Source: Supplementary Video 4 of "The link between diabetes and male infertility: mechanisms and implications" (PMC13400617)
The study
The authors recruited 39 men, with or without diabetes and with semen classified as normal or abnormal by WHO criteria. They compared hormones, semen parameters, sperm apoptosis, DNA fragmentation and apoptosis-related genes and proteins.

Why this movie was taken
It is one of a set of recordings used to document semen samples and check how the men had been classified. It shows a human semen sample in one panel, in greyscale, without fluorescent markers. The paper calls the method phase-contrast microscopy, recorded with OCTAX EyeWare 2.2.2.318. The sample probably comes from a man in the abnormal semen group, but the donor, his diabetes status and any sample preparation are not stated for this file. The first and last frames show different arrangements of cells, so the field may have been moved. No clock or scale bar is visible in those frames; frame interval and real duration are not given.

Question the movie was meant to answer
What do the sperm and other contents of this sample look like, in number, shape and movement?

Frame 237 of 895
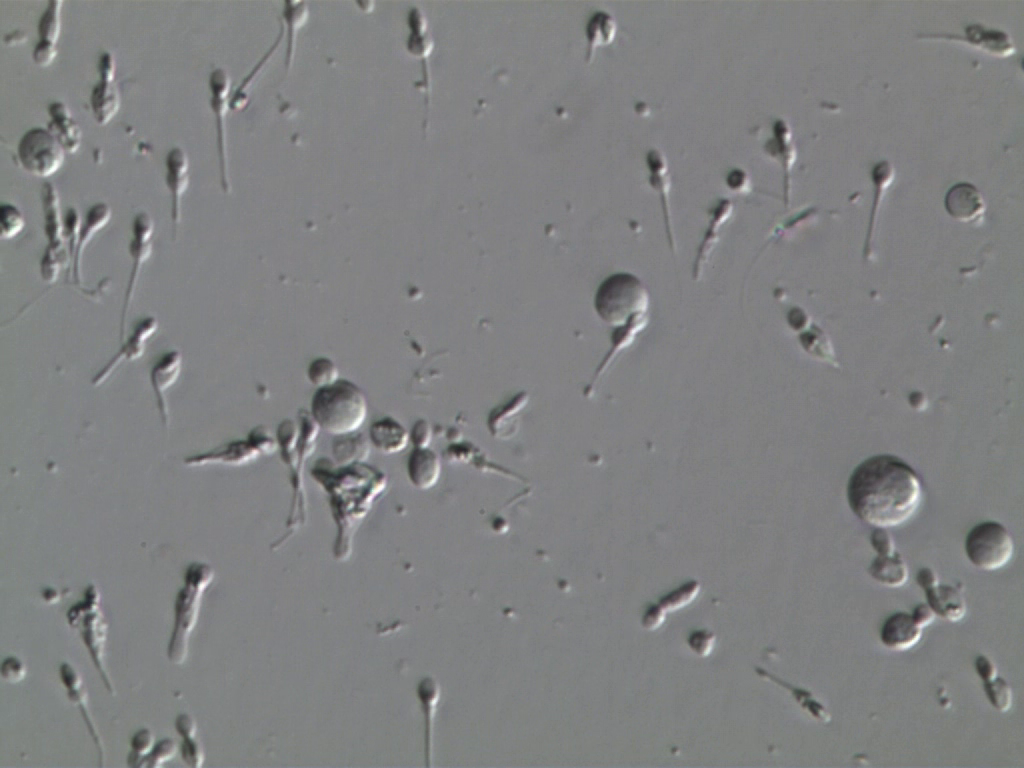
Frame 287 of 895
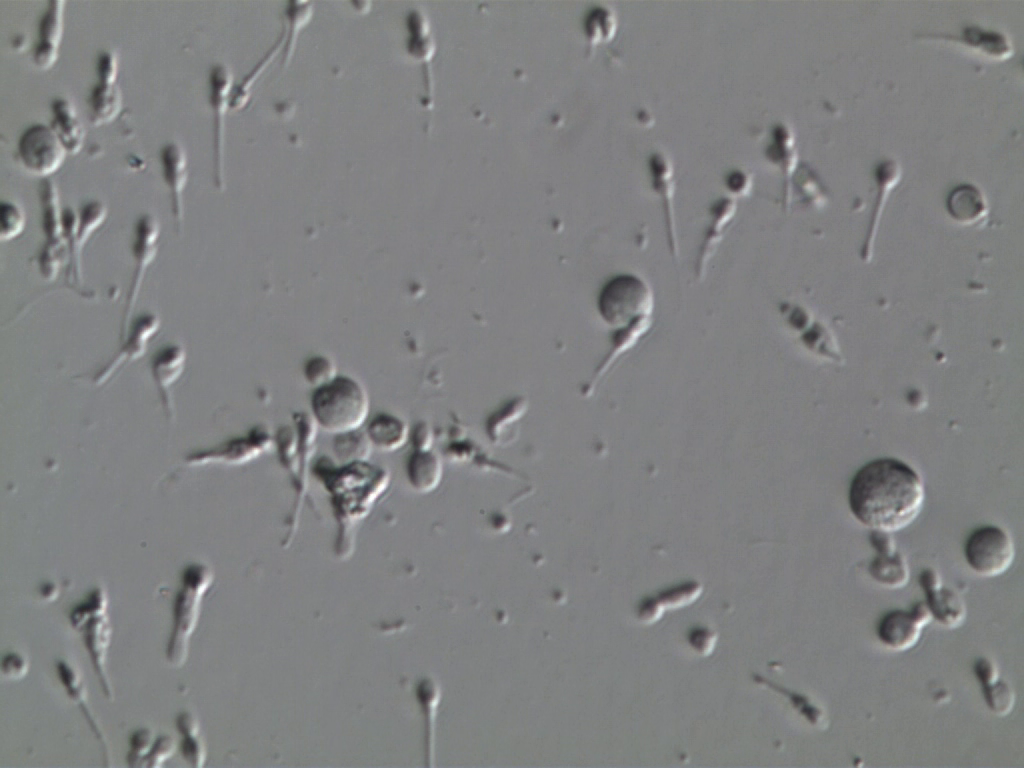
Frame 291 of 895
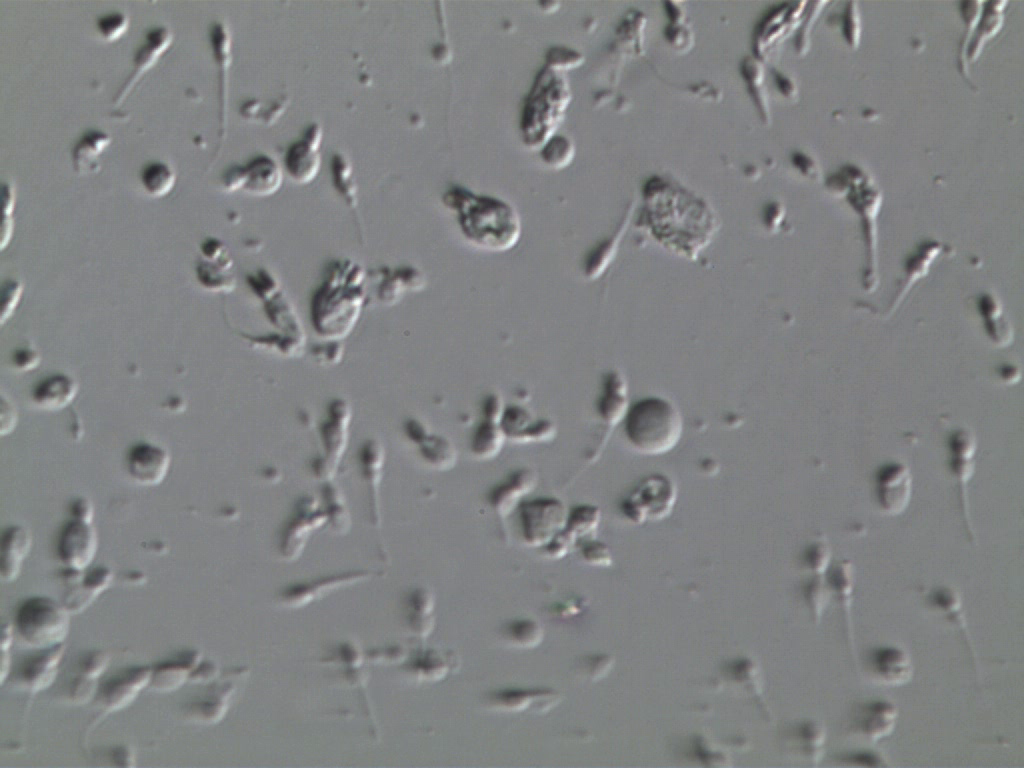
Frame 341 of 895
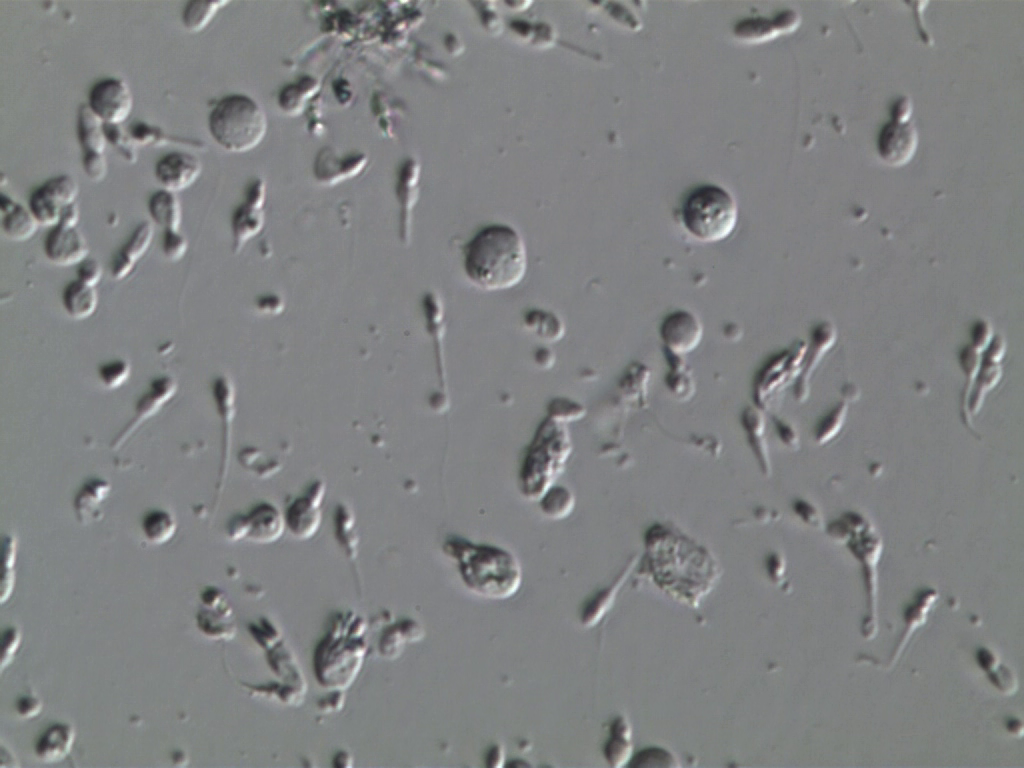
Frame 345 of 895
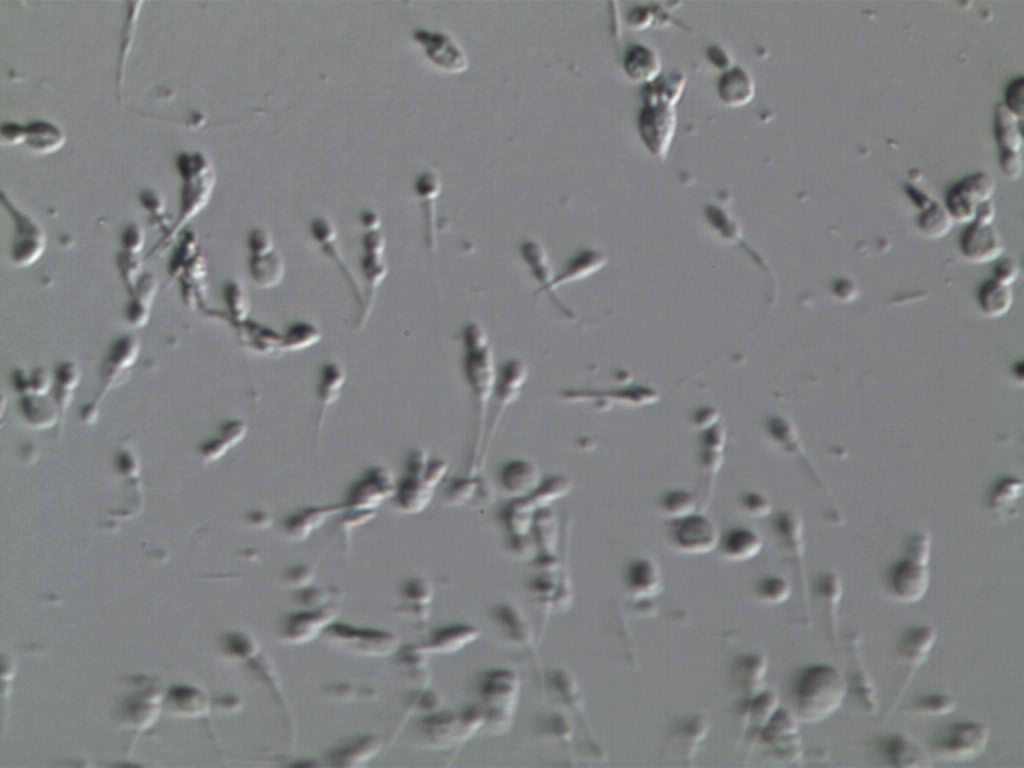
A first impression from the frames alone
Settled sperm share a polar orientation: heads toward one edge of the field, tails toward the other. Seen: in view after view most slender sperm, including immotile ones, lie roughly parallel with tails trailing the same way. Frame 1 is more mixed. The minority pointing the other way includes the sperm flexing in place from 651 onward. Several live cells (109-193, the creeping sperm up to 413, the swimmer of 785-895) also head the same general way. The notes treat cell angles as random. Known: shear flow aligns tethered sperm with the tail downstream, and motile human sperm can turn upstream (rheotaxis). Inference: heads may have stuck while the chamber filled, so the layout records that flow. If so, some now-immotile cells may have been swimming upstream when they were caught. Relief contrast favours some line directions, but it should not distinguish head-up from head-down.

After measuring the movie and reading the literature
Stuck sperm nearly all point the same way
In one semen recording 240 of 269 marked sperm, most of them apparently still, have their heads toward the top of the picture and tails trailing down; a past current in the dish could explain it, but this was not tested.

The cause was not tested: there is no known flow or filling direction, no killed sperm and no turned dish, and my drift measure failed. What can be tested is the layout, and it is real.

I marked head-to-tail vectors for 269 sperm in 13 views of this one preparation: 240 had the head toward the top, with mean resultant length 0.74 and mean direction 94 degrees. Cells in a view share a history, so the field is the fairer unit; 13 of 13 field means fall between 82 and 108 degrees. Frame 1 is the most mixed but leans the same way, 11 of 13.

Because I knew the claim when marking, I added a blinded test. Elongated objects were chosen by segmentation, stripped of light-and-dark relief and randomly turned end for end. Of 24 scored, 21 proved head-up. A crude automatic head finder gave 18 of 23 and reversed with the image, though one field, 237, disagreed at 2 of 5.

The bias does not need current swimming. Of sperm whose image hardly changed during a hold, 117 of 125 were head-up; in the less constant classes 65 of 79 and 21 of 23 were. Focus changes blur this split and alignment does not rise steadily with stillness. Five clearly moving cells mostly point or travel broadly up, too few to separate rheotaxis from chance.

The other movies help only in part. In MOESM4 all 21 marked vectors point the opposite way, so the bias is not fixed to camera or optics. The other four do not clearly repeat it: MOESM3 leans weakly and not significantly toward a liquid edge, MOESM2 is mixed, MOESM6 and MOESM7 look disordered, with too few automatic counts to exclude a weak bias.

The best inference is a past current: heads caught on the floor and tails swung downstream, or cells were laid down aligned as liquid spread. I put this near 60 percent. Upstream swimming before arrest, a tilted dish or stage jerks along the same axis, and attraction to an edge remain possible.

The passages of the paper that I read do not mention orientation or how the sample was loaded. Fig. 2B, apparently from this area, shows the pattern while pointing only at malformed cells. Human sperm alignment in flow is known and described as passive (PMC4804285); upstream turning is quantified for motile sperm (PMC4031982). Searches found no count of settled still sperm in a clinical dish. I rate this a real, ordinary physical pattern, a new case of a known kind, and a warning that cell angles in such a video need not be random.

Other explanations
1. Upstream swimming (rheotaxis), then arrest: about 18%. For: motile human sperm align against flow (PMC4804285) and the few moving cells mostly head up. Against: most cells are still and many grossly malformed, yet aligned; five moving cells cannot decide. 
2. Settling on a tilted dish, or stage jerks aligning tails: about 11%. Stage moves are mostly vertical in the image, the same axis as the cells; frame 1, before the large vertical moves, is already biased, but earlier moves are unknown. Tilt cannot be tested. 
3. Swimming to an edge or up a chemical gradient, then sticking: about 9%. For: a non-significant lean toward the liquid edge in MOESM3. Against: no edge in the main movie; MOESM2 mixed at its edge. 
4. Relief-contrast, viewing or marking bias: about 2%. Blinded rotated scoring gave 21:3 and MOESM4 has the opposite sign. Relief may still favour detecting some line directions.

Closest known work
Nearest opened: PMC4804285 (passages): human sperm heads align with flow as a passive hydrodynamic process without a change in beating. Same: head alignment scored against an axis. Differs: selected motile sperm, imposed flow, live alignment. What is left as new here is only a count of polarity in mostly still, often malformed sperm in a clinical recording, with no known flow. 
PMC4031982 (passages): motile human and bull sperm turn upstream within a range of shear; the words immotile, dead and tether gave no passage on fixed cells. 
PMC12285247 (abstract opening only): non-motile bacteria align with flow. 
PMC6237856 (abstract opening only): stallion rheotaxis compared with human and ram. 
Seven searches gave no paper counting polarity of settled immotile human sperm in a clinical dish. Older reports of dead sperm orienting in flow are recalled only, not checked.

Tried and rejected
Automatic head-end detector: reverses correctly under 180 deg rotation but finds only 0-5 cells per view, and field 237 disagreed (2/5); support only. Bulk-drift measurement from debris: failed, since stuck cells also scored as moved through focus change and jitter; no statement on present flow. Temporal-variance maps: dominated by jitter and refocusing, used only to locate obvious movers. Patch correlation as motility score: confounded by focus, so low-correlation cells are not all motile and alignment did not rise steadily with it. MOESM4 stillness test: also confounded by refocus. Vectors for MOESM3 and MOESM4 were marked unblinded from sampled frames; MOESM2 was not counted.

